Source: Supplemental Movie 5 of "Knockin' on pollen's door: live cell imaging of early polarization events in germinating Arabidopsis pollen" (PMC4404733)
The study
The authors germinate Arabidopsis thaliana (Col-0) pollen in vitro, on agarose-solidified medium containing 10 µM epibrassinolide under a cover slip, and film marker lines for cytoplasm, vesicles, F-actin or sperm cells by spinning disc confocal microscopy before, during and after germination.

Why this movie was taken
It follows the two sperm cells carried inside the pollen's vegetative cell. Otherwise normal pollen carries two markers: HTR10-RFP (red, sperm cell nuclei) and TET9-GFP (green, sperm cell plasma membranes), shown over a transmitted-light image in a single panel. The vegetative nucleus is not labelled. Arrowheads added by the authors mark a sperm plasma membrane extension that physically connects one sperm cell to the vegetative nucleus. The printed clock gives minutes before (negative) or after germination, from -123 to 225 min, about 3 min per frame; in this study time 0 is the last frame before a tube emerges. Scale bar 15 µm.

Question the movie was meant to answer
Where are the sperm cells before and after germination, and does their position change at any particular stage of pollen tube growth?

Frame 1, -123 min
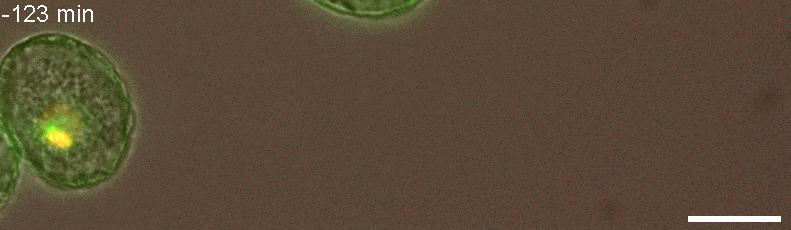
An Arabidopsis pollen grain is a cell within a cell: a large vegetative cell, which will build the tube, carries two small sperm cells in its cytoplasm. Each has its own plasma membrane, and a single inner membrane derived from the vegetative cell encloses them (PMC9909283). The sperm cells cannot swim. In work on many flowering plants, they travel as a male germ unit, linked to each other and, by a cytoplasmic extension of one of them, to the vegetative nucleus, with the vegetative cytoskeleton thought to move the assembly. HTR10-RFP, a sperm-specific histone H3, reports their chromatin, and TET9-GFP, a tetraspanin, their membranes. The movie asks whether this cargo is positioned before the tube emerges or relocates at some stage of growth.

Two hours before germination, the grain is rounded but its wall is still slightly wavy on one side, so hydration is probably not quite complete; no bulge marks a germination site. Its granular cytoplasm fills the interior, without an obvious large vacuole. The sperm cells lie close together, off-centre but away from the wall: one gives compact, overlapping nuclear and membrane signal, while the fainter, diffuse patch beside it is probably its sister at another depth. No extension is resolved, and the vegetative nucleus is unlabelled, so their linkage cannot be judged yet. The faint outline of the wall is probably autofluorescence, not TET9.

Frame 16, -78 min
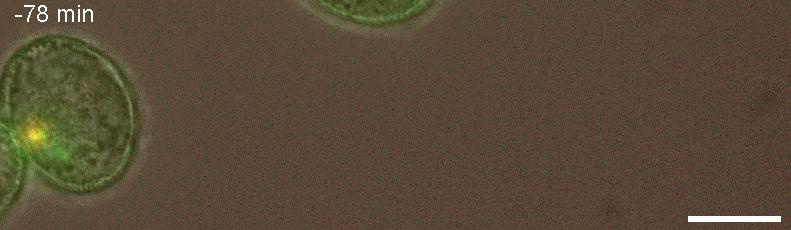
The vegetative cell is repositioning its sperm cells well before it builds a tube. The HTR10-marked chromatin moves roughly 4-5 µm from the interior toward the wall beside the neighbouring grain, mostly between about -117 and -99 min, and then stays near that side. Such slow, intermittent drift suggests that the cargo is carried by cytoplasmic movement or the cytoskeleton, neither of which is labelled, though a slight roll of the grain could contribute. The sister cell's diffuse signal also changes position around the brighter one, so the pair probably turns or shifts in depth.

A faint TET9 signal with little HTR10 lies on the grain-centre side of the nuclei from about -111 to -105 min, and from about -99 min a similar signal trails from them into the grain on their other flank. This membrane could be the extension toward the unlabelled vegetative nucleus, or the out-of-focus edge of a sperm cell.

The wall, slightly wavy at first, is smooth by -108 min, so hydration is probably only now complete and turgor has risen, although a small focus change could also smooth the outline. No bulge marks a germination site.

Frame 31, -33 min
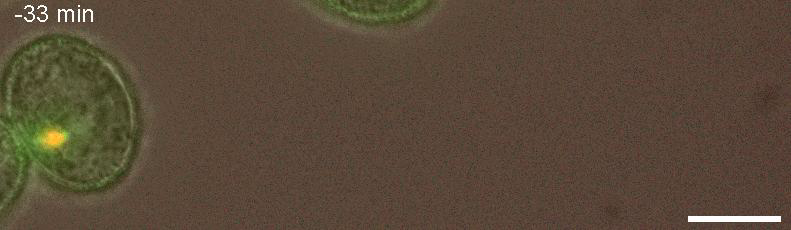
The vegetative cell now moves its sperm cells in larger, reversible steps, still without a tube. The pair sinks out of focus at -75 to -72 min, is compact again by -69 min, and has drifted only about 2.5 µm by -48 min. It then travels roughly 4-5 µm along the side of the grain, away from the neighbour, to near the wall by -42 min, stays there at -39 min, and is back about as far inward by -33 min. The wall outline stays fixed, so a rolling grain is less likely. The granular cytoplasm also rearranges, so streaming or cytoskeletal transport is probable, but neither is labelled. The earlier stay by the neighbour-side wall was therefore a pause, not docking.

The chromatin signal is most compact from -63 min and elongated by -33 min, consistent with the pair turning or entering focus. The TET9 streak beside it broadens into a faint rounded patch at -66 to -63 min, then fades. It could be the extension lying against the unlabelled vegetative nucleus, or out-of-focus sperm membrane. Its loss need not mean disconnection.

No bulge has formed, so none of these positions can yet be tied to a germination site.

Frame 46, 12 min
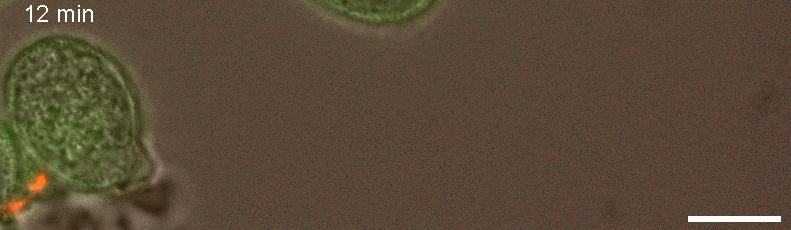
The vegetative cell now germinates, without its sperm cells waiting at the exit. The wall flattens slightly away from the neighbouring grain by -3 min, protrudes by 3 min and forms a short, broad bulge by 12 min, as turgor probably pushes out a locally weakened wall. This site lies about 14 µm from the sperm cells' position at -33 min, about 17 µm from their place beside the neighbour at -78 min and about 11 µm from their wall visit at -42 to -39 min, so neither approach to the wall marked it.

The sperm cells stay compact until -27 min, then their signal spreads and, with some wavering, shifts about 4 µm farther from the future exit by -6 min. In other Arabidopsis pollen the vegetative nucleus also moves away from the germination site at this stage, and inhibitors of actin or myosin block this (PMC11211427). HTR10 is almost lost at -3 min, shows a faint ring at 0 min and is gone by 3 min, while TET9 fades by 12 min, probably because the cells moved out of the focal plane. The cytoplasm also coarsens, consistent with reorganisation for tube growth.

The two HTR10-bright bodies outside this grain are not its sperm: they appear at -12 min while its own remain visible. Arriving with dark material and then staying still, they are probably nuclei discharged by a burst neighbour; absent TET9 suggests damaged sperm membranes.

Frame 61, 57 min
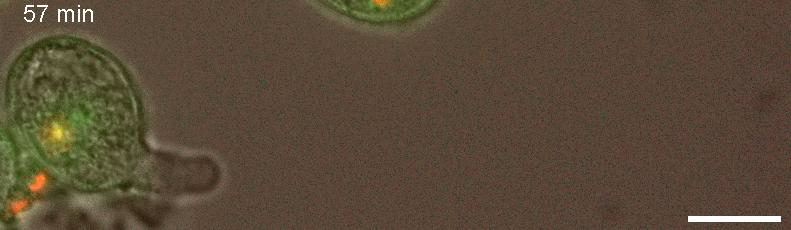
The vegetative cell switches from a stalled bulge to rapid tube growth, but its sperm cells stay behind. The bulge barely changes until 33 min, extends slowly to 51 min, then gains about 6 µm by 57 min (roughly 1 µm/min). This lag probably reflects the time needed to establish a secretory tip, where turgor stretches newly delivered, pliable wall.

HTR10 and TET9 return as a broad blur by 21 min, supporting my reading that the sperm cells had left focus. The blur is some 4-5 µm nearer the exit than the faint ring at 0 min, so the cells drifted exitward while out of focus, yet it still lies centrally, about 9-10 µm from the tube base, until 45 min. As the tube accelerates, the signal shifts about 5 µm away from the exit by 54 min and sharpens by 57 min. Tube growth therefore does not immediately pull the cargo along. A TET9 patch without HTR10 lies beside the nuclei, toward the grain centre; it could be the extension or sister-cell membrane.

Smooth, granule-poor areas open at the rear of the grain from about 48 min, probably enlarging vacuoles that help displace cytoplasm tubeward.

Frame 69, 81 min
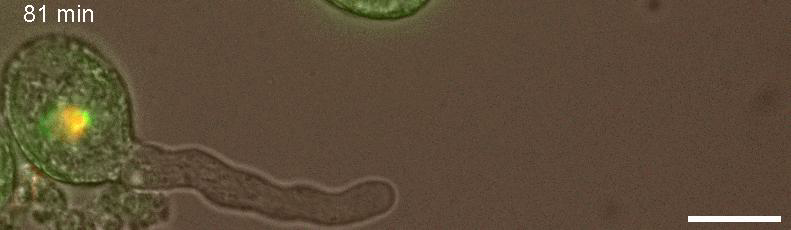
The vegetative cell sustains polarised growth while its sperm cells still wander inside the grain. The tube extends at about 0.9 µm/min until 78 min and bends slightly, consistent with steady wall delivery at a tip whose growth direction drifts. The further 10 µm or so apparent by 81 min coincides with a shift in field and focus, so it is not safe evidence of acceleration.

The HTR10-marked chromatin moves about 5 µm toward the exit by 69 min, then retreats inward by 72 min without entering the tube. The rearward shift at 57 min was therefore temporary too, and tube elongation is not yet coupled to sperm entry. Cytoplasmic flow or actin-based transport probably moves the pair back and forth.

The signal blurs from 69 to 78 min but is compact after refocusing, which argues against chromatin decondensation. TET9 now flanks the chromatin, brightest on the exit-facing side. This could be sperm membrane or the base of the extension; a link to the vegetative nucleus remains unproven.

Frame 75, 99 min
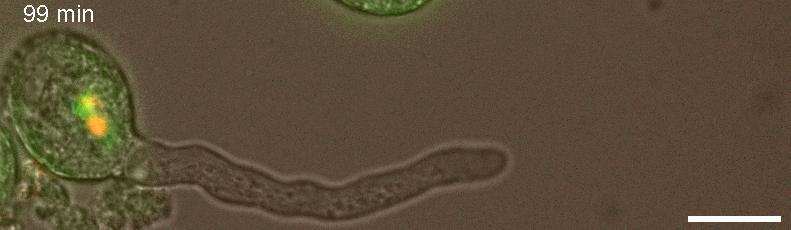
The vegetative cell turns its sperm cells as a linked pair inside the grain while the tube grows steadily. HTR10 resolves into two nuclei by 87 min, so the single mass at 81 min was probably both sperm cells stacked in depth. They lie about 6 µm apart at 90 min with TET9 membrane bridging the gap, then pivot and draw closer by 99 min. Staying together through this turning suggests physical attachment, with vegetative actin or streaming probably moving the pair.

At 93 min, a tapering TET9 process without HTR10 reaches about 4-5 µm from the leading sperm cell toward the tube mouth; it is shorter and fainter by 99 min. This is the best candidate yet for the extension to the vegetative nucleus, which would then lie nearer the exit, though it remains unlabelled.

The tip advances about 19 µm at a near-constant 1.1 µm/min, while neither sperm cell enters the tube. Elongation and sperm entry thus remain uncoupled.

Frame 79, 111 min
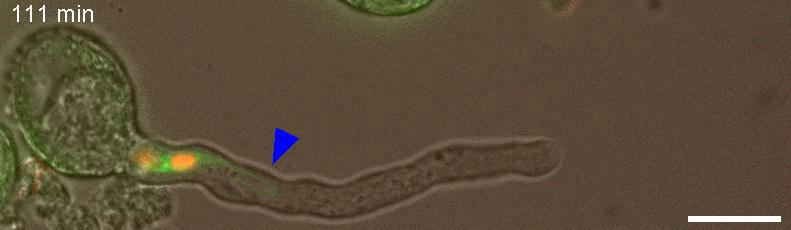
The vegetative cell now moves its sperm cells into the tube, and the membrane extension goes first. A faint TET9 thread, marked by the authors, reaches the tube by 102 min, appears shorter at 105 min, then reaches farther by 108 min while both HTR10-labelled nuclei remain in the grain. This strengthens my reading of the 93 min process as the extension, with the unlabelled vegetative nucleus probably leading.

The leading sperm cell creeps only about 4 µm until 108 min; both then travel roughly 11-13 µm in 3 min, in single file with TET9 bridging them. By 111 min the thread extends about 15 µm ahead and seems to split into fine lines, perhaps around the vegetative nucleus.

The tip advances only about 0.7 µm/min, so growth alone cannot carry the cargo. Actin-based transport or streaming probably does, perhaps with traction through the extension. Smooth space, probably vacuole, enlarges at the grain's rear and may help displace cytoplasm tubeward.

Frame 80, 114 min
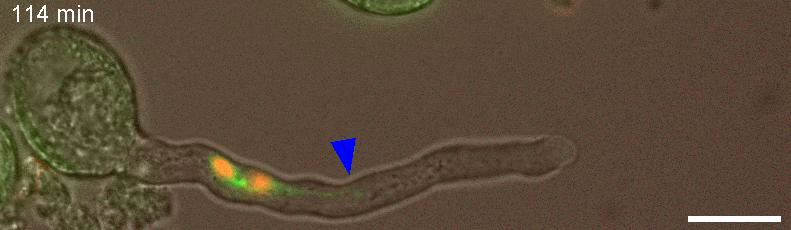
The vegetative cell now carries the whole male germ unit down the tube as one assembly, at a sustained pace. Both HTR10-labelled nuclei advance about 12-13 µm in 3 min, roughly 4 µm/min and much the same as their entry step, so entry was not a single jump through the tube mouth. Their spacing stays near 6 µm, with TET9 brightest in the membrane between them, and the extension's far end moves a similar distance, keeping about 15-17 µm ahead of the leading nucleus. This constant geometry supports a physical linkage, with the unlabelled vegetative nucleus probably at the front.

The tip advances only about 0.7-0.8 µm/min, so the cargo is catching up with it. Actomyosin-driven streaming and microtubule motors could both contribute: in other Arabidopsis tubes, blocking myosin slows the vegetative nucleus, while removing microtubules makes its movement faster and irregular (PMC11211427). None of these, nor the force on the extension, is visible here. Granular cytoplasm still fills the tube behind the sperm cells, so an advancing vacuole is not pushing directly against them.

The fine lines at 111 min now appear as mainly one thread, leaving the suggested envelope around the vegetative nucleus uncertain.

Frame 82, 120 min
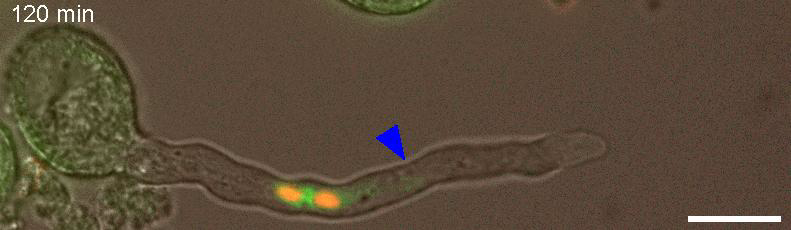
The vegetative cell slows its male germ unit from rapid transport to about the pace of tube growth. The two HTR10-labelled nuclei advance about 9 µm by 117 min (3 µm/min), then only 2-3 µm by 120 min, staying 6-7 µm apart with TET9 between them. They are therefore no longer catching up with the tip, which gains about 1.5 µm and then 3 µm as a narrower, clear dome. The narrowing suggests that secretion is now confined to a smaller area of the tip.

The extension's visible far end moves differently, about 4 µm and then 5 µm, so its lead over the front nucleus shortens to roughly 12 µm and recovers to about 15 µm. The "constant geometry" I described at 114 min thus held only briefly. The extension is probably a flexible tether, and the sperm cells, outpacing its front at first, were probably not simply towed. Actin-based transport could act on them directly. The thread is faint and interrupted, probably partly out of focus, so its true length is uncertain.

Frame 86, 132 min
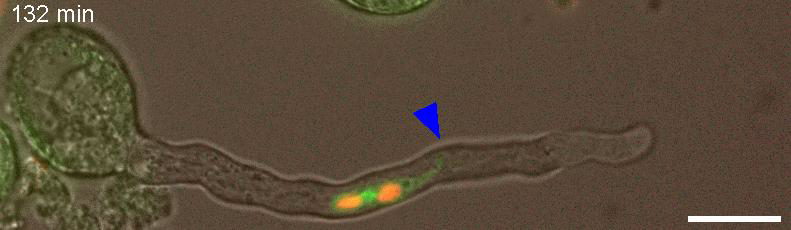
The vegetative cell now moves its male germ unit in stop-and-go steps rather than at the tip's steady pace. By 123 min only the front sperm nucleus advances, so the gap between the HTR10-marked nuclei widens from about 6 to 8 µm. Both then move roughly 5 µm by 126 min, pause as the gap closes to 6 µm, and move another 4 µm by 132 min. TET9 bridges them throughout, which suggests a compliant link. In other Arabidopsis tubes sperm cells move in similar runs and pauses, even when the germ unit has come apart (PMC7921805), so intermittent forces acting on the sperm cells themselves are plausible; no motor or filament is labelled here. The tip gains about 7-8 µm and the sperm cells about 10 µm, so my "no longer catching up" at 120 min described a brief slowdown.

The extension's marked end hardly advances after 126 min, so its lead shortens to about 8 µm. The vegetative nucleus may have paused, or the thread's far part left focus.

The new tube segment is narrow and granule-poor. In the grain, clear space divided by cytoplasmic strands suggests continuing vacuolation.

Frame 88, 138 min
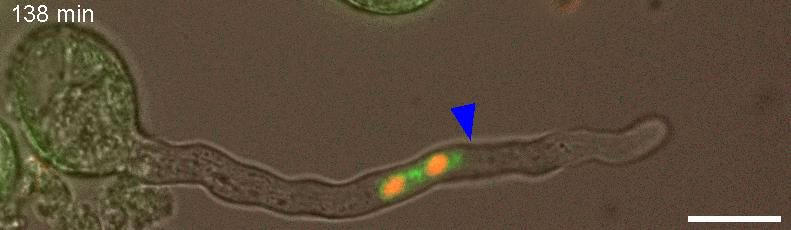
The vegetative cell briefly reverses its sperm cells before driving them forward again, so transport within the tube runs both ways. Both HTR10-labelled nuclei slip about 1.5-2 µm toward the grain by 135 min, then advance roughly 9-10 µm by 138 min. Their spacing holds near 6.5 µm during the reversal and widens to nearly 8 µm in the run, with TET9 still bridging them.

During the retreat the extension's far end hardly moves, and the kinked thread straightens along the tube wall, as a slack tether would. As the sperm cells then surge, its visible lead falls from about 12 to 4 µm and only a blunt TET9 patch remains. The thread may have folded, shortened or left focus. Its visible end gains only 2-3 µm, so pulling through the extension is an unlikely driver; direct actin-based transport or streaming is more probable.

The tip slows to about 0.5 µm/min and bends, so the cargo gains on it. In the grain, strands shift around the clear space, consistent with a remodelling vacuole.

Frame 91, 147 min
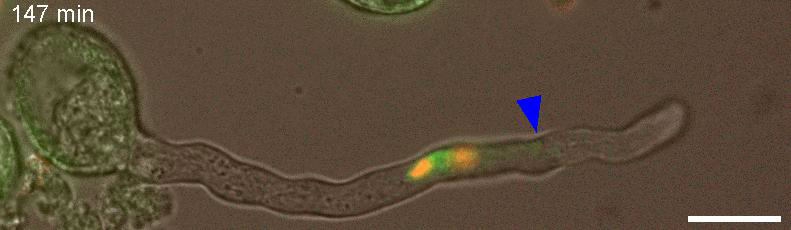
The vegetative cell keeps its sperm cells shuttling back and forth, so little of their movement becomes progress. Both HTR10-labelled nuclei advance about 3 µm by 141 min, slip back a similar distance by 144 min, then run about 5 µm forward by 147 min. They reverse together, 7-8 µm apart with TET9 bridging them, as a linked pair would. Bidirectional cytoplasmic streaming or competing cytoskeletal forces could drive this.

The faint extension is again marked about 12 µm ahead at 141 and 147 min, but only a short TET9 trace shows at 144 min. Its loss at 138 min was therefore not lasting; folding or loss of focus fits better than detachment. The front nucleus blurs by 147 min while its sister stays sharp, suggesting that the pair has tilted in depth rather than that chromatin decondensed.

The tip slows to roughly 0.35 µm/min and keeps curving, so the cargo's net gain of 4-5 µm barely exceeds growth. In the grain, granular cytoplasm rounds up beside expanding clear space, probably vacuole.

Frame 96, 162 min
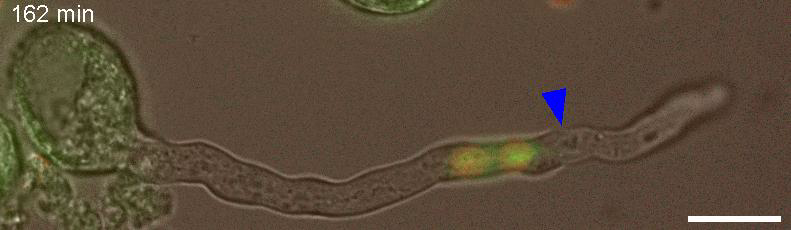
The vegetative cell hauls its sperm cells backward, then drives them forward past their starting point. Both HTR10-labelled nuclei pause until 150 min, slip 5-7 µm toward the grain by 153 min (the largest reversal in the tube so far), recover by 159 min, then advance 7-9 µm by 162 min. The pair moves together, its spacing cycling between about 6.5 and 8 µm. A taut TET9 strand between the cells at 159 min supports a compliant link. The tip meanwhile grows steadily at about 0.5 µm/min, so fluctuating growth does not explain the reversals; bidirectional streaming or competing motor forces probably do.

The front nucleus regains sharp HTR10 signal during the retreat, which supports tilt rather than decondensation at 147 min. Both nuclei blur by 162 min, probably from defocus. The extension is barely resolved, but its marked end gains only about 4 µm, so the apparent lead shortens to roughly 7 µm.

In the grain, granular cytoplasm shifts toward the tube side around a large clear space, probably vacuole.

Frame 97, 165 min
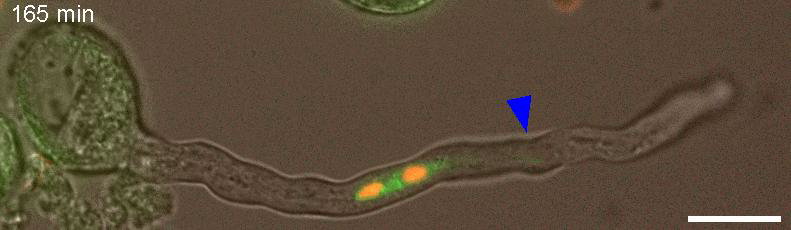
The vegetative cell now drives its sperm cells about 17 µm back toward the grain in 3 min (nearly 6 µm/min), by far the largest reversal in the tube. Both HTR10-labelled nuclei move together, keeping their spacing near 7.5 µm with TET9 between them. The tip scarcely advances and the tube does not shorten, so the retreat is internal transport. In other pollen tubes, streaming runs tipward along the cortex and back through the centre; a shift into a rearward stream, or a switch in motor forces, could explain it.

The extension's marked end retreats only about 6 µm, so its lead grows from roughly 7 to 18 µm, with TET9 tapering ahead of the front sperm cell and a faint distal streak. This favours a folded or slack tether being drawn out, perhaps tugging the unlabelled vegetative nucleus backward, although streaming could move both.

HTR10 is again compact and elongated, supporting defocus rather than decondensation at 162 min.

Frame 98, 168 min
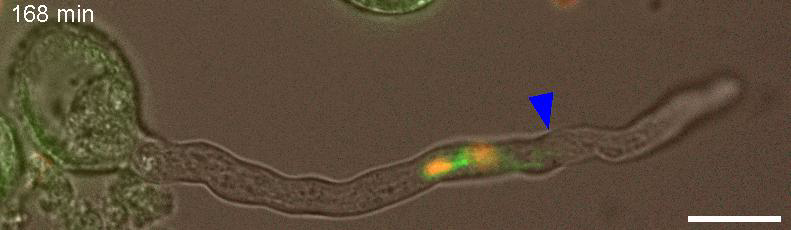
The vegetative cell returns its sperm cells tipward, recovering about 11 µm of the 17 µm retreat in 3 min (nearly 4 µm/min, similar to their entry speed). Both HTR10-labelled nuclei move together at an almost unchanged spacing of about 7 µm, with a bright TET9 strand between them. The tip gains only about 1.5 µm, so this is again internal transport. The quick reversal fits a change of streaming lane or motor balance, and shows that the retreat was neither lasting nor a detachment.

The extension's marked end advances only about 3-4 µm, so its lead shrinks from roughly 18 to 11 µm. A faint distal TET9 streak stays almost where it was as the sperm cells approach, as a slackening tether would. Another faint patch lies beside it, perhaps a fold or membrane around the unlabelled vegetative nucleus.

The front nucleus blurs while its sister stays sharp, probably tilting again. In the grain, granular cytoplasm gathers near the tube mouth beside the presumed vacuole.

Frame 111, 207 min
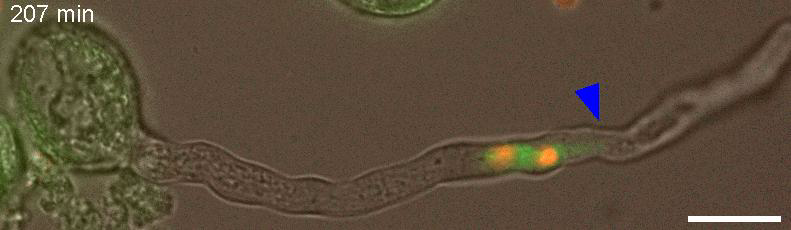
The vegetative cell keeps its sperm cells shuttling, in quick tipward runs and slower slips back, so that little of their travel becomes progress. The HTR10-labelled pair slips about 4 µm toward the grain by 171 min, then runs forward 6-9 µm within single 3 min intervals ending at 174, 183 and 207 min, and about 5 µm by 195 and 201 min. Between these runs it pauses at 177 min and falls back 2.5-4 µm at a time, losing about 8 µm in three steps from 183 to 192 min. About 54 µm of travel thus nets only 10-11 µm (0.3 µm/min), a rate similar to that of the tip until about 201 min, when it reaches the edge of view. Forward runs that are faster than the backward ones also characterise sperm transport in other Arabidopsis tubes (PMC7921805), so a biased tug of opposing forces is plausible.

The pair's spacing compresses to about 5.5 µm in the 180 min retreat and stretches beyond 8 µm at 174-177, 183 and 195 min, with TET9 still bridging it, so the link stays compliant. The extension's marked lead varies from about 15 µm at 180 min to about 4-5 µm at 201 min, again as a flexible tether would.

A smooth compartment enlarges in the tube ahead of the extension, probably vacuole, although the unlabelled vegetative nucleus cannot be excluded. In the grain, granular cytoplasm abruptly reoccupies much of the clear space at 207 min, so vacuolar filling there, at least in this plane, was not one-way.

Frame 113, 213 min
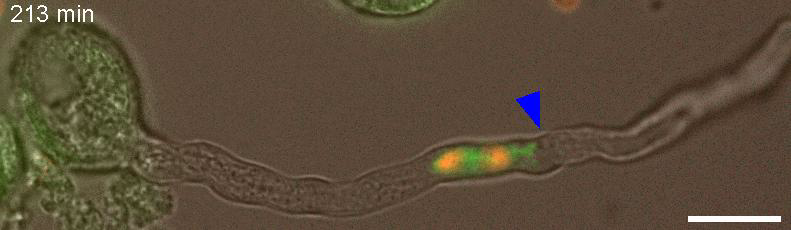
The vegetative cell again pulls its sperm cells back toward the grain, and this time the extension comes almost as far with them. Both HTR10-labelled nuclei barely shift until 210 min, then retreat about 8 µm by 213 min (nearly 3 µm/min), 7-8 µm apart with TET9 between them. The tube's bends stay fixed, so this is internal transport, probably a rearward stream or a shift in motor balance. It is a larger single step back than any from 171 to 204 min, and it cancels the forward run that ended at 207 min.

The extension's marked end withdraws about 2 µm and then 7 µm, keeping a lead of 6-8 µm. Unlike at 165 min, the tether is hardly drawn out, so the linked parts probably ride the same flow. At 213 min TET9 sharpens into a fork against a rounded, granule-poor area, perhaps prongs gripping the unlabelled vegetative nucleus, which revives my 111 min suggestion.

The smooth compartment farther ahead does not retreat with the cargo, so a vacuole remains the better reading. In the grain, clear space reopens and rounds up.

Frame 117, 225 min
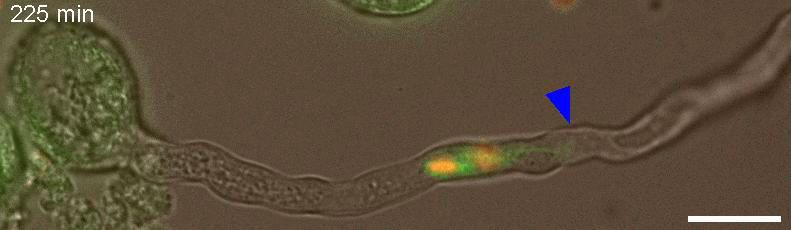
The vegetative cell is still shuttling its sperm cells as the movie ends. Both HTR10-labelled nuclei run about 8 µm tipward by 216 min, retreat about 5 µm and then nearly 6 µm by 222 min, and recover only about 1 µm by 225 min, finishing slightly behind their 213 min position. Their spacing stays near 7 µm with TET9 between them, so the pair remains linked.

This retreat draws the tether out: the extension's marked end withdraws barely 1 µm from 219 to 225 min, stretching its lead from about 10 to 14 µm. Linked parts therefore need not ride the same flow, as I suggested at 213 min. The thread now arches over an oval body with a dark central spot, a plausible vegetative nucleus held by TET9 membrane, though a vacuole or cytoplasmic inclusion remains possible.

Overall, the sperm cells wandered in the grain, entered the tube about 110 min after germination, and then moved intermittently both ways, never docking at a fixed position.

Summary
The vegetative cell builds the tube and transports two non-motile sperm cells, linked by membrane, as its cargo. From -123 min to germination, the HTR10-labelled sperm chromatin wandered inside the grain, 11-17 µm from the future exit, visiting the wall beside the neighbouring grain (-78 min) and another stretch of wall (-42 to -39 min). The tube emerged at about 3 min, stalled as a bulge, then grew at roughly 1 µm/min from about 51 min. The sperm cells stayed in the grain, moving back and forth, then turning as a pair (87-99 min).

A TET9 extension entered the tube first (102-108 min), and both sperm cells followed by 111 min at about 4 µm/min, several times faster than the tip grew. They then moved in steps and reversals, the largest being about 17 µm rearward at 165 min, and remained linked to the end. The extension probably connects to a leading vegetative nucleus, which is unlabelled. Streaming and the cytoskeleton probably move the assembly, but neither was labelled here. In this study's F-actin movie of another grain, bundles mass at the tube base from 90 to 135 min, around the time of sperm entry here; the match is only suggestive.

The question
The movie answers partly: clearly for this one grain, but not for pollen in general. Before germination, the sperm cells have no fixed position and do not mark the exit. They move about 4 µm away from it just before emergence (-27 to -6 min), as the vegetative nucleus does in other Arabidopsis pollen (PMC11211427). Defocus hides them from about 3 to 18 min; they reappear 4-5 µm nearer the exit but still central (21 min), and shift back as the tube accelerates (54 min). They remain in the grain until the tube is roughly 65-70 µm long. The one distinct transition is entry at 108-111 min; in other work the vegetative nucleus enters at about 56 ± 12 µm (PMC11211427), which fits the extension's appearance in the tube at about 65 µm. Afterwards they shuttle behind the tip without docking; the 225 min position is no farther along than at 162 min. Whether tube length or time triggers entry needs many grains.

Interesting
1. Sperm transport reverses while the tube never shortens (153, 165, 171-204 and 213-222 min); from 168 to 207 min some 54 µm of travel nets 10-11 µm. The cargo may be carried by streaming or by opposing motors: other work reports saltatory sperm movement and proposes kinesins that link actin and microtubules (PMC7921805), and finds that myosin sets nuclear speed while microtubules limit drift (PMC11211427). I am confident of the reversals, not their cause. Test: image F-actin, microtubules and organelle flow with the sperm markers, using myosin or kinesin mutants.

2. The extension's visible lead varies from about 4 to 18 µm and the sperm spacing from under 6 to over 8 µm, suggesting a flexible tether that rarely tows. Confidence is moderate, because the thread leaves focus. Test: label the vegetative nucleus (which would also identify the oval body cradled by TET9 at 225 min), image in 3D, and cut the extension by laser or use *wit1 wit2* mutants, in which the vegetative nucleus trails and seems dragged by the sperm cells (PMC8062503).

3. Clear space in the grain grows to about 204 min, then fluctuates: it shrinks at 207 min, reopens by 213 min and is largely refilled with granular cytoplasm at 225 min. Vacuolation may therefore be reversible, and not a steady push on cytoplasm, although one plane cannot separate volume change from cytoplasm streaming across it. Confidence is low to moderate. Test: use a tonoplast marker and measure volumes in 3D.

